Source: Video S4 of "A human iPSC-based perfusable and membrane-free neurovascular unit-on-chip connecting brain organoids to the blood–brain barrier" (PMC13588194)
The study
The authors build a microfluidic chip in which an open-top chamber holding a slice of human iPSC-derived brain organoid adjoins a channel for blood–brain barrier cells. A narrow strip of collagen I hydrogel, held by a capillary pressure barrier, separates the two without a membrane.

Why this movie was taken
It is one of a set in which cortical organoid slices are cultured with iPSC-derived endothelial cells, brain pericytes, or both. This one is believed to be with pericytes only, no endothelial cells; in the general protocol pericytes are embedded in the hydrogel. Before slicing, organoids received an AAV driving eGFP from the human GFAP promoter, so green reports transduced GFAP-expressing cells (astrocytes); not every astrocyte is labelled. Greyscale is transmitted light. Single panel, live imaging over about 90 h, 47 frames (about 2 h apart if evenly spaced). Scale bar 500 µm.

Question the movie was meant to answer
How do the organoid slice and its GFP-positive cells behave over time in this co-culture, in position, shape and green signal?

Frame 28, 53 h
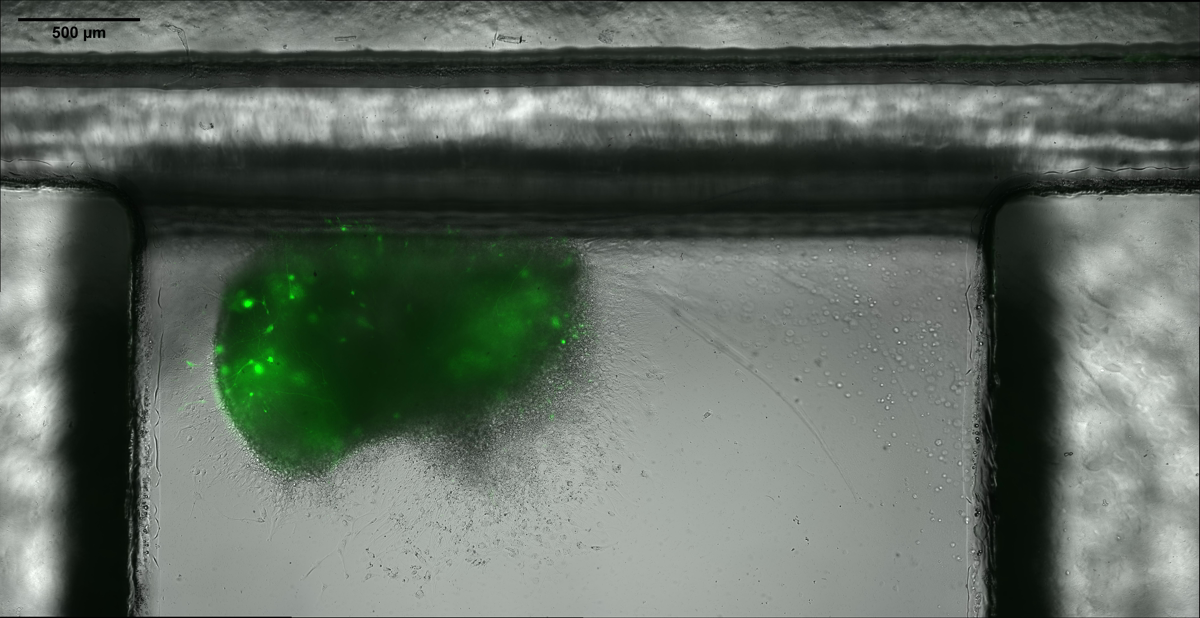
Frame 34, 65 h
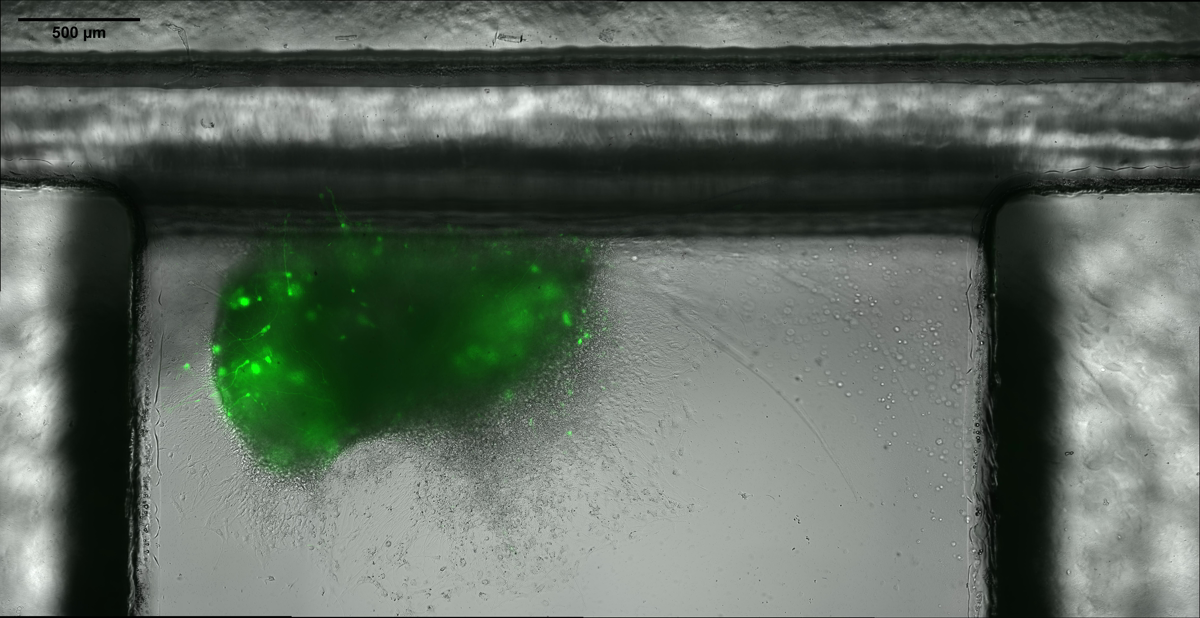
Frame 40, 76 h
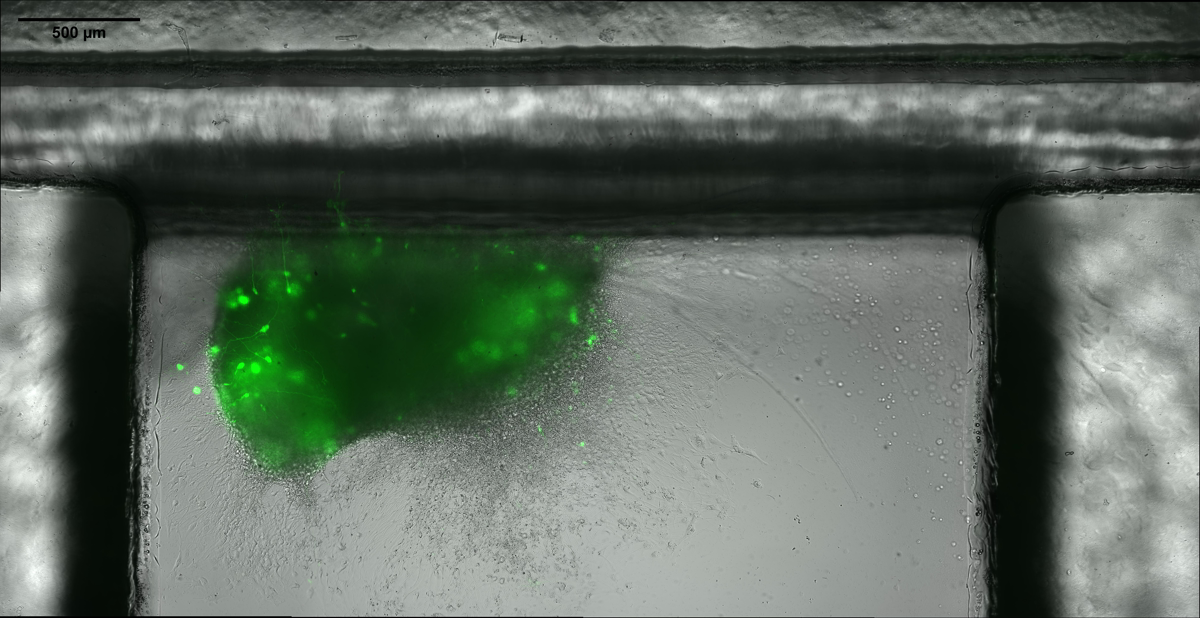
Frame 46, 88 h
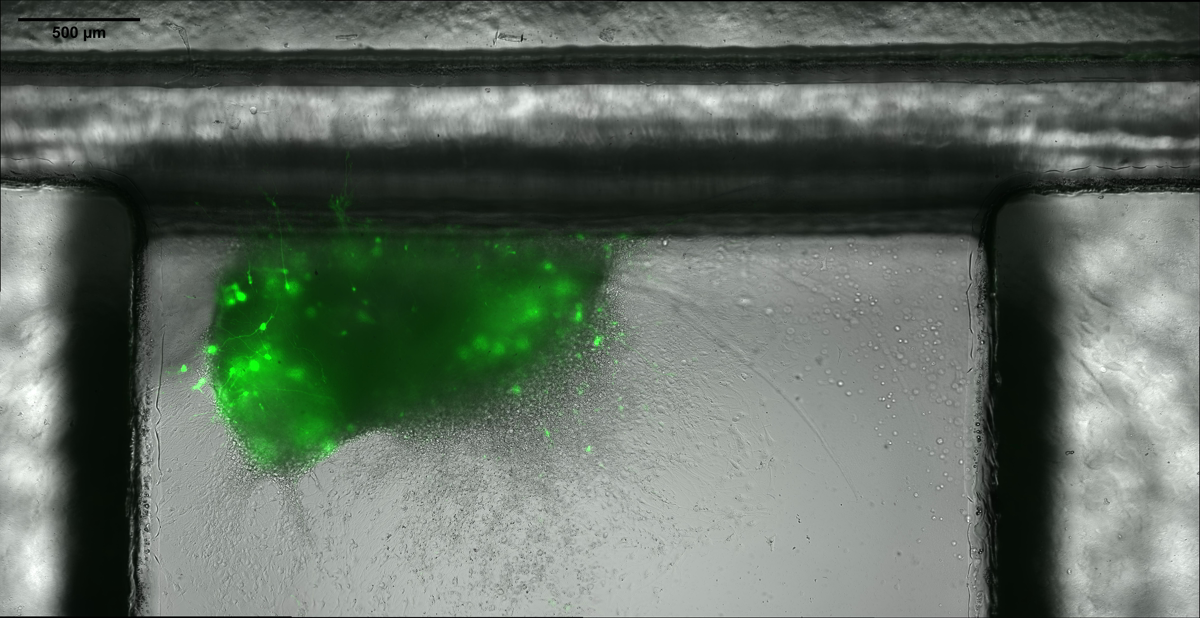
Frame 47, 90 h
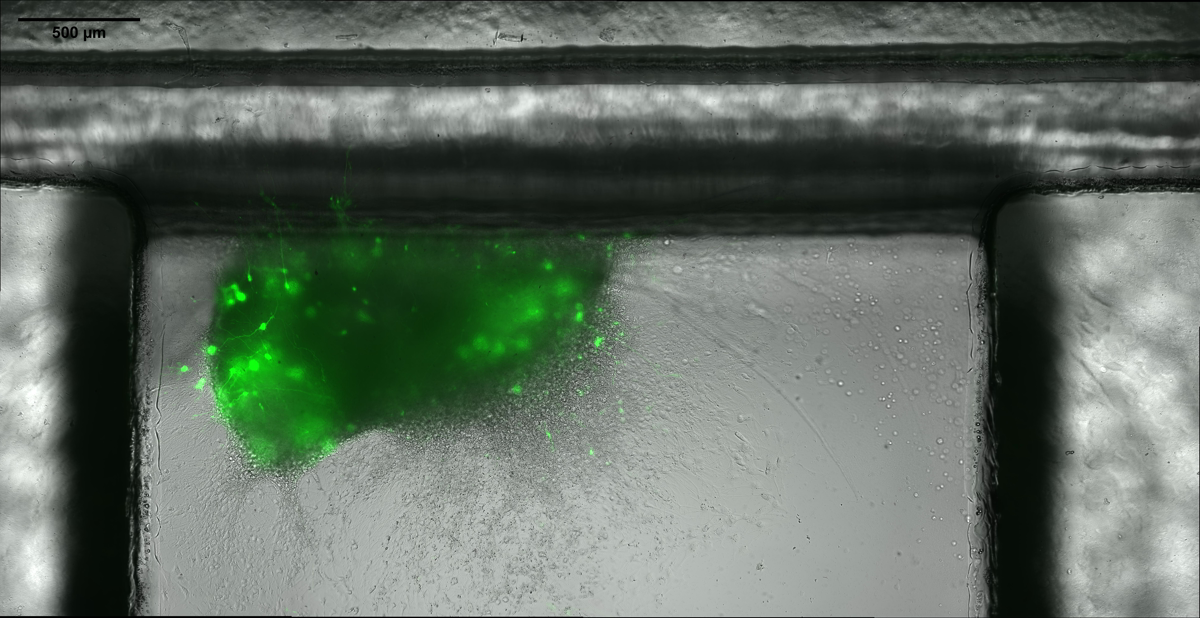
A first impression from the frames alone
A labelled process meets the chamber wall, its tip brightens, then it is replaced by a bright round body lying nearer the slice. Seen: a thin eGFP-positive process spans margin to wall by about 67-68 h, its tip is brighter at 68 h, it is curved at 70 h, and by 74 h only a compact bright body remains partway back. That body lies closer to the slice at 76 and 78 h. Known: migrating glia can translocate the soma along a leading process, and cells can retract after contact. Inference: cytoplasm or a soma moved into the tip, and wall contact was followed by recoil and return. The round shape lasts about 6 h, which is long for ordinary mitosis. Touching an inert wall may have triggered a reversal, but this is one cell.

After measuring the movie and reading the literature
A glial cell body leaps out, then returns
Once, in one of five organoid movies, a labelled glia-like cell body that had sat at the slice edge for about 43 hours vanished within a single 2-hour frame gap, just as a round labelled body appeared 180 µm away on the track of a long process that had reached the chamber wall; that body then crept part of the way back and spread out again.

This is one event in one of five movies. At 2 h per frame and with one label, three things its explanation needs cannot be tested: that the two bodies are the same cell, that this cell owned the process, and that the wall mattered. The one available check on the wall came out against it as a sufficient trigger: of two labelled processes seen to reach the wall, one was followed by a soma jump.

What is seen is clear. A process grew to the wall, and its tip brightened over frames 35-37. By frame 38, about 72 h, the external process and tip were gone and a compact round body lay between wall and slice. The first reader missed that a labelled cell body at the slice margin, present in 23 of 23 frames before, vanished in the same gap while its neighbour was unchanged. The new body lay 182 µm from that site and within 1.5 pixels of the former process in frames 38-40, but 3.8 pixels off in frame 41. It moved about 77 µm toward the slice in 6 h, was round for three frames, then spread into an elongated, branched cell that stayed outside to 90 h.

The simplest reading is that this cell body moved out of the slice along or beside the process, rounded up and partly returned. I put that identity at 75%. Against it, the hop is unseen, the cell barely moved beforehand, and in earlier frames the process lines up with a deeper cell that itself later moved toward the margin. That cell's process could have snapped and balled up, or a loose cell could have settled. Brightness cannot decide, because the green signal clips and doubles between frames 40 and 41. The body is never seen at the wall, so recoil from the wall is not shown.

A screen of five movies paired no other abrupt loss and appearance, but it was designed on this event. A slow exit of a labelled cell occurs in another movie and in Fig. S3A.

The paper passages I read report sprouting and migration in general. Fig. S3B stops at 28 h at another site; Fig. 5B could not be viewed. The nearest known result is process extension triggering somal translocation in neurons. Slingshot migration, jump-and-divide in human radial glia, process withdrawal with rounding at division and reversal after front collapse cover the other elements. What remains new is their sequence in one cell. Faster imaging with nuclear and membrane labels would settle it.

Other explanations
1. Process of cell C snaps and its distal part balls up; B's loss is coincidental. For: alignment with C, whose proximal part remains in frame 38; external process flux 4393 is close to the clipped body flux 5219. Against: B, present in 23 of 23 earlier frames, must vanish in the same gap; the body survives at least 18 h and branches. About 12%. 
2. B was loosely held, detached and settled in view. For: B is round and blurred, body round for 3 frames. Against: 182 µm sideways onto a ~3 px track, synchronous loss of the process, no stage move. About 10%. 
3. Mitotic somal translocation (oRG 'jump and divide'), a sub-mode of the leading reading. For: GFAP-promoter cell, fast hop, rounding, then an elongated body. Against: rounded at least 4 h, 0 of 10 frames show two separable cells (profiles clipped near 110). About 15%. 
4. Death or blebbing: re-spreads and branches. <2%. 
5. Drift, splice or focus artefact: stage and neighbour steady. <1%.

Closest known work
Nearest: PMC11790904 (passages opened): leading-process extension raises membrane tension and triggers somal translocation in olfactory interneurons; its introduction cites a threshold process length. Same: process extends, then soma jumps. Differs: neurons, no rounding and return. 
PMC6414652 (passages opened): 'slingshot' migration, slow stretch, trailing-adhesion failure, sudden forward jump; mesenchymal cells in fibre matrices. 
PMC7467727 (passages opened): mitotic somal translocation in dissociated human oRG cells, ending in division. 
PMC5290330 (passages opened): human neuroepithelial cells retract the basal process and round up, dividing within an hour of retraction onset. 
PMC3522601 (passages opened): Schwann-cell front collapse can be followed by reversed soma translocation. 
PMC4181976 (abstract only): OPC processes retract on contact with other glia. 
LEFT AS NEW: only the combination, seen once, of abrupt exit, at least 4 h rounded, and partial return in a GFAP-reporter organoid cell beside a wall.

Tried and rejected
Fluorescence conservation: not usable as proof; green clips over bright transmitted light (21-38 clipped pixels per body), B is seen through tissue, and signal rises over the movie. Ribbon flux along the old track does not fall after frame 37 (4393, then 4446, 4218), because the body lies in the ribbon; the tip part does fall to 0. Division: two cells never resolved, limited by clipping. Wall contact as sufficient trigger: came out against; a second labelled cell near (184,366) sent a thin process to the wall by frames 34-36 and its soma only drifted, x=178-187 afterwards. The automatic leftmost-pixel trace for that process is contaminated by a static edge at x=158, so contact is judged by eye. Screen: also one unpaired weak vanishing in other1 (frame 31), three unpaired appearances in other5 (frames 43-45), and hits at the stage shift in frames 14-16; it finds abrupt events in bright somata only. Not run: reversal rate of processes that do not reach a wall, and a chance estimate for the B/body coincidence.

